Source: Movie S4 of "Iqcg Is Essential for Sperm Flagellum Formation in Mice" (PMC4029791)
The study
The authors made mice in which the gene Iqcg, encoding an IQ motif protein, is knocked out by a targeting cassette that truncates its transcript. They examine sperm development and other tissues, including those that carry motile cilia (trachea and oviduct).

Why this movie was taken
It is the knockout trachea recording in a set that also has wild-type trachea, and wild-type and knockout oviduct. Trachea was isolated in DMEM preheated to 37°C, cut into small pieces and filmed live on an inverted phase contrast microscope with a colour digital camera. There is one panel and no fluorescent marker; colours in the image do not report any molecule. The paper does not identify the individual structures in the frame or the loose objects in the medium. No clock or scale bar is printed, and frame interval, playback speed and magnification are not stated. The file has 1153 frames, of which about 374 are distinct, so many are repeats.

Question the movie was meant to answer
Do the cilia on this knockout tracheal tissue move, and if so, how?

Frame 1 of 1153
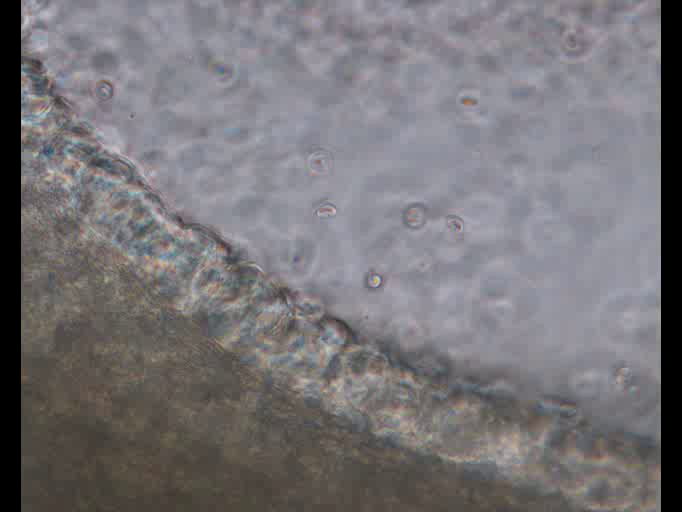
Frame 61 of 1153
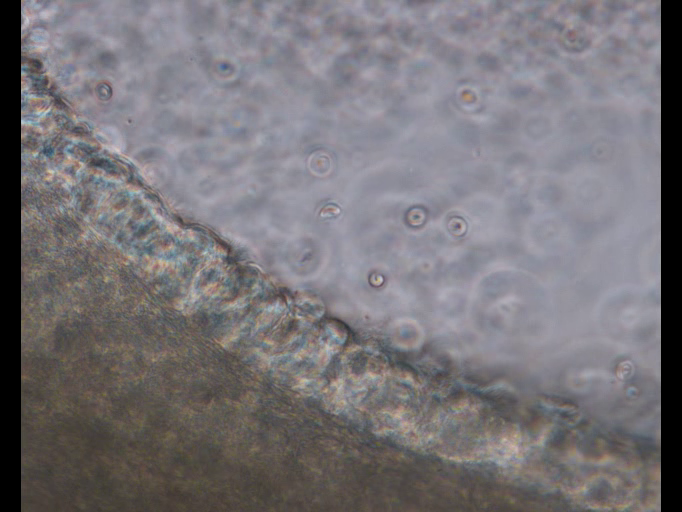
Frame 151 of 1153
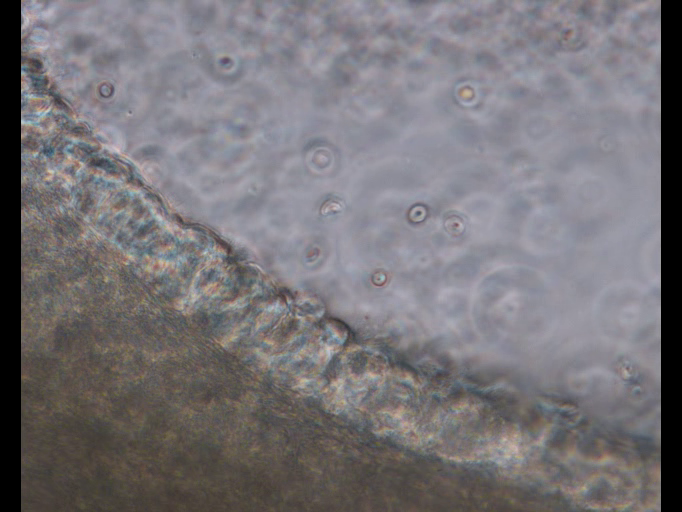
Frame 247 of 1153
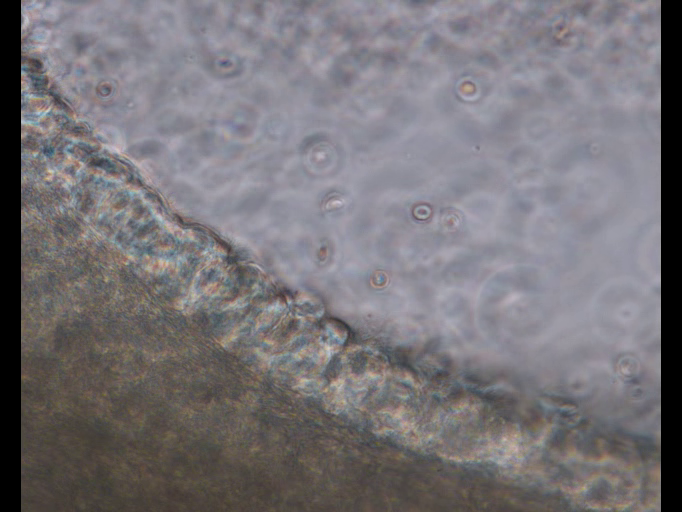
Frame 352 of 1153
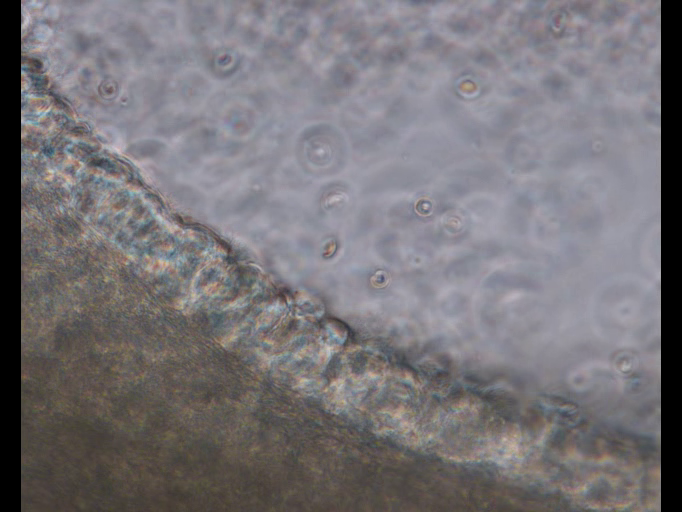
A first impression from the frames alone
Loose cells pass through focus one after another while the tissue stays sharp, suggesting a shared movement in depth. Seen in the frames: the narrow cell starts as a blurred dark core in a halo, is sharp around frames 352-730, then becomes pale with doubled outlines. The cells farther out develop widening halos in turn: one very early, its neighbour next, one of the pair by mid-movie, the other of the pair and the notched cell late. Meanwhile other bodies start blurred with dark or tinted centres and sharpen late. The lining keeps its focus. Inference: most of these cells probably move the same way along the optical axis, so the main transport may lie out of the image plane and be missed by looking for a stream along the edge. Red blood cells settle in medium, which is the simplest cause; a vertical limb of ciliary recirculation is possible.

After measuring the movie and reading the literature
Loose cells change focus beside still windpipe tissue
While the knockout windpipe tissue stays in focus, loose blood-like cells beside it move through the focal plane; at least five clearly recede from focus the same way, most simply because they are sinking, but a direction shared by all the cells was not proved.

The tests that would name the cause are missing: no z-stack, clock or cilia-free control exists, and a test for one direction shared by all cells was inconclusive (35 cell pairs for, 31 against).

What is seen is simpler. The knockout trachea lies still, shifting by no more than 0.4 px and keeping its sharpness. Beside it, loose rounded, crescent-shaped and rod-like bodies, probably red blood cells (inference from shape), change focus one after another. The narrow cell is sharpest near frame 541 and another body near frame 1037; a third sharpens late.

The strongest part is recession from focus. In 5 of 14 followed bodies, widening rings surround a pale core, at 16-24 px per 1000 frames, in windows fixed beforehand. A blind ring finder independently picked up two of these cells, found no shrinking long track, and found one blurred ring that did not change, which argues against focus drift.

The approaching half is weaker. In windows that I chose, five dark-core bodies had shrinking rings, but with fixed windows only one dark-core window shrank, three grew and thirty were undetermined. One body was sharp early and then stayed dark-cored. Comparing colour profiles, the best assignment put two cells against the majority, although the weighted sum favoured one direction. Tilt near focus could cause this, but so could mixed directions. 'Most cells move the same way' is therefore only partly supported.

Nor is transport shown to lie mainly out of plane: the cells also drift sideways, mostly upward at 20-40 px per 1000 frames, with some moving differently, and depth is uncalibrated.

Sinking remains the simplest explanation. Red cells are denser than medium and the clear recessions have similar rates. With an assumed 6 µm cell, 30 frames/s and ring cone, the drift is of the order of 0.3-0.8 µm/s, near a rough Stokes estimate of 1 µm/s. Ciliary recirculation or bulk flow could add to it or replace it: parts of the edge flicker, and simulated ciliary flow includes vertical transport.

Cells change focus in wild-type trachea too, but direction could not be measured there. The oviduct movies are uninformative.

The paper passages read discuss neither loose cells nor flow, and the figures opened show fixed tissue. Reading depth from ring size and red-cell settling are established. The finding is real but ordinary.

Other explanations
1. Ciliary recirculation as main cause of the depth motion, about 15%; as minor contributor likely. For: flickering edge segments, unlike sideways paths, and possible mixed directions (C, G, J). Against: the 5 clear recessions agree in sign and roughly in rate across the field.
2. Bulk convection or residual flow after mounting, about 15%. Fits the sideways drift; cannot be excluded without a tissue-free dish.
3. Stage or focus drift, under 3%: tissue sharpness constant, one ring unchanged.
4. Tilt or tumbling as whole cause, under 3%: explains crescents, rods and dark/pale changes near focus, and may explain C, G and J; cannot make a ring widen steadily from 23 to 33 px (A).
5. Repeated frames or compression, under 1%: changes run smoothly over hundreds of frames.

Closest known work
Nearest: PMC4557086 (opened), depth of out-of-focus particles from ring radius with z-calibration. Same principle; differs in fluorescent beads and calibration.
PMC8832033 (opened): red-cell sedimentation in whole blood; same proposed cause, dense and aggregated rather than sparse cells.
PMC12779159 (opened): simulated ciliary flow with vertical transport; supports the rival in principle.
PMC12566158 (opened): mouse trachea cilia imaging; no hits for red blood, beads, settle, recircul or focal plane.
PMC3931569 (opened): earlier Iqcg mutant; no tracheal flow in passages found.
PMC11910659 (opened): Drc knockouts including trachea; methods passages only.
Left as new: only the description of this drift in this recording, with no new biology shown.

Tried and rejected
Kymographs with hand paths were noisy; a second version was spoiled by the black border for H and I. A check returned nothing and was rewritten as a check. The 5-of-5 shrinking count of a check depended on my windows and radius limits and is withdrawn as proof. The claim that two blind tracks are cells A and B was wrong: both are A. The time-direction test by colour profile gave 35 to 31 pairs; background positions gave 42 to 49. WT automatic fits failed. No depth or speed is claimed as measured.

